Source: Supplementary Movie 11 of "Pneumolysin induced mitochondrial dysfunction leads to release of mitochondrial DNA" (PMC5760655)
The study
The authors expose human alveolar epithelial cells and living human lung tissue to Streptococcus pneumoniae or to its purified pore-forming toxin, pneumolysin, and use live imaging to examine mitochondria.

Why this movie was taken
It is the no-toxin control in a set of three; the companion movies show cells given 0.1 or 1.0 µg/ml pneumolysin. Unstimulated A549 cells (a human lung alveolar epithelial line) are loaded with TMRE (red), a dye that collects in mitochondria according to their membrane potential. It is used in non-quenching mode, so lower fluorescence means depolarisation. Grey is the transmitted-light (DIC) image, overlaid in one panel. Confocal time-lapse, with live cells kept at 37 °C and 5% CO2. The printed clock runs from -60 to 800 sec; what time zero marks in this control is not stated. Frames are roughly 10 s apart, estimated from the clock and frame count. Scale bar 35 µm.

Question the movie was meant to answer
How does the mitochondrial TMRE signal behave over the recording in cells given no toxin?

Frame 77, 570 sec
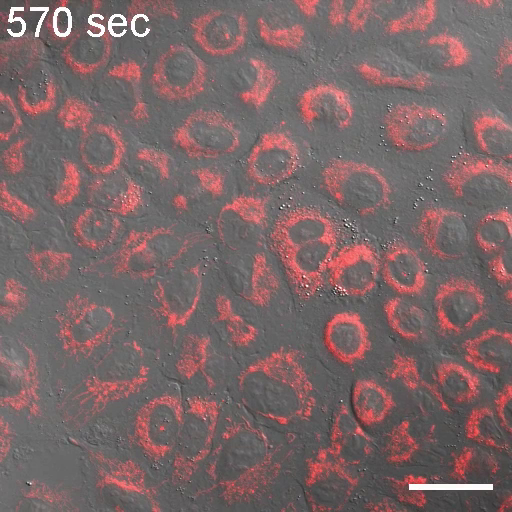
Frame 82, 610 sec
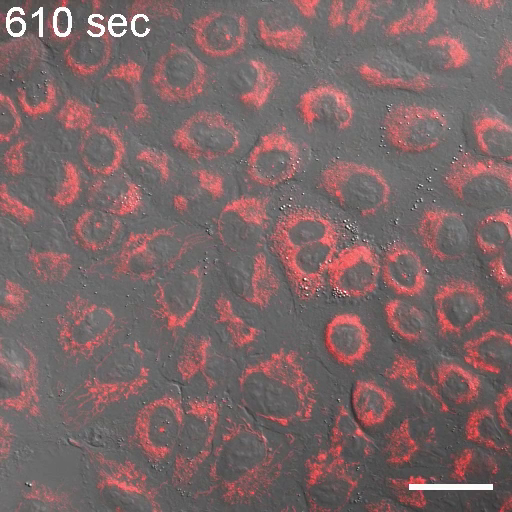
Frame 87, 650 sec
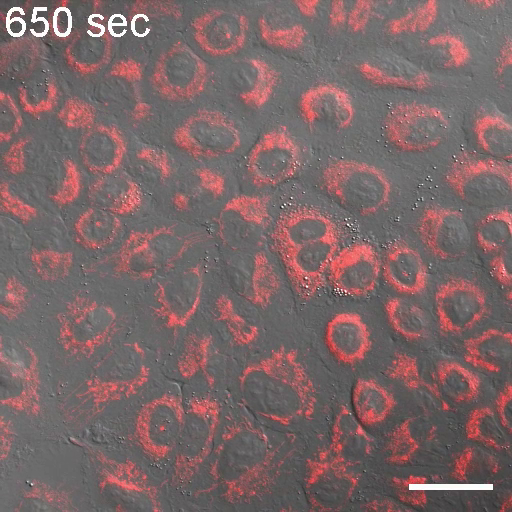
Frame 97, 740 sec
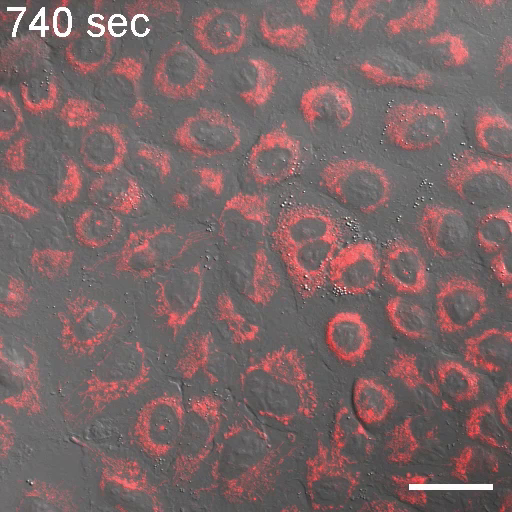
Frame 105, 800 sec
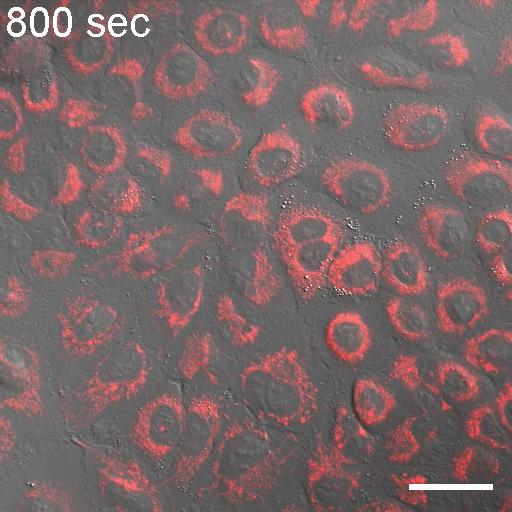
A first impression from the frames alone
A polarised mitochondrial strand turns into beads late, without toxin; one bead separates and a sphere forms nearby. Frames: the strand is continuous at 650 sec, has one thin place by about 680 sec and another by 720 sec, ends in a rounded bead by 740 sec, and that bead is separate by 800 sec. One mitochondrion at the network edge becomes a sphere about 2 µm across. Both keep TMRE. Threads in the adjoining cell stay sharp, so defocus is unlikely. Established knowledge: pearling can be reversible in healthy cells, and exciting TMRM-like dyes can bead mitochondria in some cells. Inference: in this control, shape changes before potential is lost, so rounded mitochondria in the toxin movies need not be a toxin effect. Spontaneous pearling, fission and light stress are all open.

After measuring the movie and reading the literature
Mitochondria briefly bead in one untreated cell
In one untreated lung cell a bundle of mitochondria splits into blobs late in the film, but a similar split had appeared and closed minutes earlier, and other sites in the same film also break and rejoin, so this looks like ordinary mitochondrial movement rather than a new late event.

What this report cannot test comes first: with one plane, one dye and one light dose, it cannot show that a membrane divided or why. The claim covers one strand and one round spot in one cell.

The first reader saw a real shape change but took its second episode for its first. Below the nucleus of a spread cell lies a thick bundle of mitochondria. At 630-690 s its faintest point holds about 95% of the tail signal; at 720 s it holds 30%, and by the end the tail looks separate and the main mass is knobbly. At the network edge an elongated spot becomes rounder, some 2.5-3 µm across. Strand TMRE stays within a few percent of its start, so potential is kept.

Applied to the whole film, the same measurement changes the meaning. The bundle was already split at 120-180 s, down to 27%, filled by 480 s, then split again at 720 s. Compact spots sat at that edge in the first frame, a little weaker than the late sphere. This contradicts the late onset, not the late beads themselves.

Other sites do similar things. Outside this cell, 14 of 28 sites that were ever continuous later break, and 5 of 121 make a full cycle; only 2 show exactly the open-closed-open order. In the 0.1 µg/ml film 13 of 25 break and 3 of 121 cycle. Breaks are most frequent in the last quarter of both films, which speaks for light stress or ageing; joins rise as well, which speaks for turnover. Round-spot counts and a shape index stay flat across the control field. In a third, untreated film, thin arcs also break and rejoin by eye. The target cell's gain in round spots is at the 81st percentile of windows: high, not exceptional.

Gross defocus is unlikely, but 1-2 pixels of late drift are present.

The paper reports mean TMRE only for this movie and scores shape in other samples. Its claim that the toxin fragments mitochondria does not rest on this film. The general caution, that mitochondria can round without toxin or loss of potential, is sound but established: fission and fusion with potential kept, reversible pearling in healthy cells and light-driven beading with related dyes are in print. Best reading: ordinary rearrangement, about 75% likely, mechanism open. Low interest.

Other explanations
Light stress from TMRE excitation (10-15%). For: related red dyes including TMRM bead mitochondria in fission-deficient fibroblasts (PMC11853634); strong light rounds MitoTracker Red mitochondria (PMC8161535); breaks are most frequent in the last quarter. Against: joins rise too; round-spot counts (94, 90, 98, 91, 93, 92, 81, 87, 83, 82, 92) and isotropy (0.135 to 0.134) stay flat; the gap closed while imaging continued. No light-dose test exists, so a mild local effect stands.

Purely optical, strand weaving through the plane or drift (10%). For: one plane, 1-2 px late drift. Against: high-pass sharpness 0.051-0.056 late against 0.053-0.061 earlier, with a brief high of 0.063 at 540 s; nodules are bounded. Cannot be settled without z-stacks.

Early injury in this one cell (below 5%). For: late rounding. Against: TMRE kept, DIC outline unchanged by eye.

Noise, compression, duplicates (below 5%). Against: the gap lasts many unique frames.

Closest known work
Nearest opened: PMC3986258 (passages read): in live cells long complex mitochondria tend to divide and small round ones to fuse, with potential maintained. Same: polarised mitochondria changing shape without insult. Differs: scored events with a matrix marker; here one plane, dye only.
PMC13627768 (passages read): review; frequent reversible pearling in physiological conditions, and beaded shape alone does not prove it. Differs: no continuity data here, not clearly periodic, slow.
PMC11853634 (passages read): light-driven reversible pearl necklaces with red dyes including TMRM in fission-knockdown fibroblasts; not in other knockdown cell types tested. Differs: A549, no knockdown, self-reversal under imaging.
PMC8161535 (passages read): strong illumination swells and rounds mitochondria. Differs in dose, dye, extent.
PMC3447926 and PMC4244163: openings only; leads, not tests.
What is left as new: only the measured timing of one strand in one unstimulated A549 cell.

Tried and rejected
Column-maximum profile: noisy, replaced by a path-based gap. First drift estimate locked to a pixel pattern; replaced by smoothed correlation. First blob detector failed on a function argument; the rewrite finds a synthetic disc, not a line, and the late sphere. First break scan oversampled overlapping pairs (7 open-closed-open pairs at 3 sites, one the target and one in its cell) and suggested a late surge; the de-duplicated scan weakens it but does not erase it. No statistical test was run on those small counts, and a 'site' may hold several mitochondria. Blob counts depend on brightness, so falling counts with toxin are not read as fewer beads. Isotropy rises with 1.0 µg/ml (0.139 to 0.172), slightly with 0.1 (0.138 to 0.144), not in control, but dim noise may also raise it. No blind hand scoring.

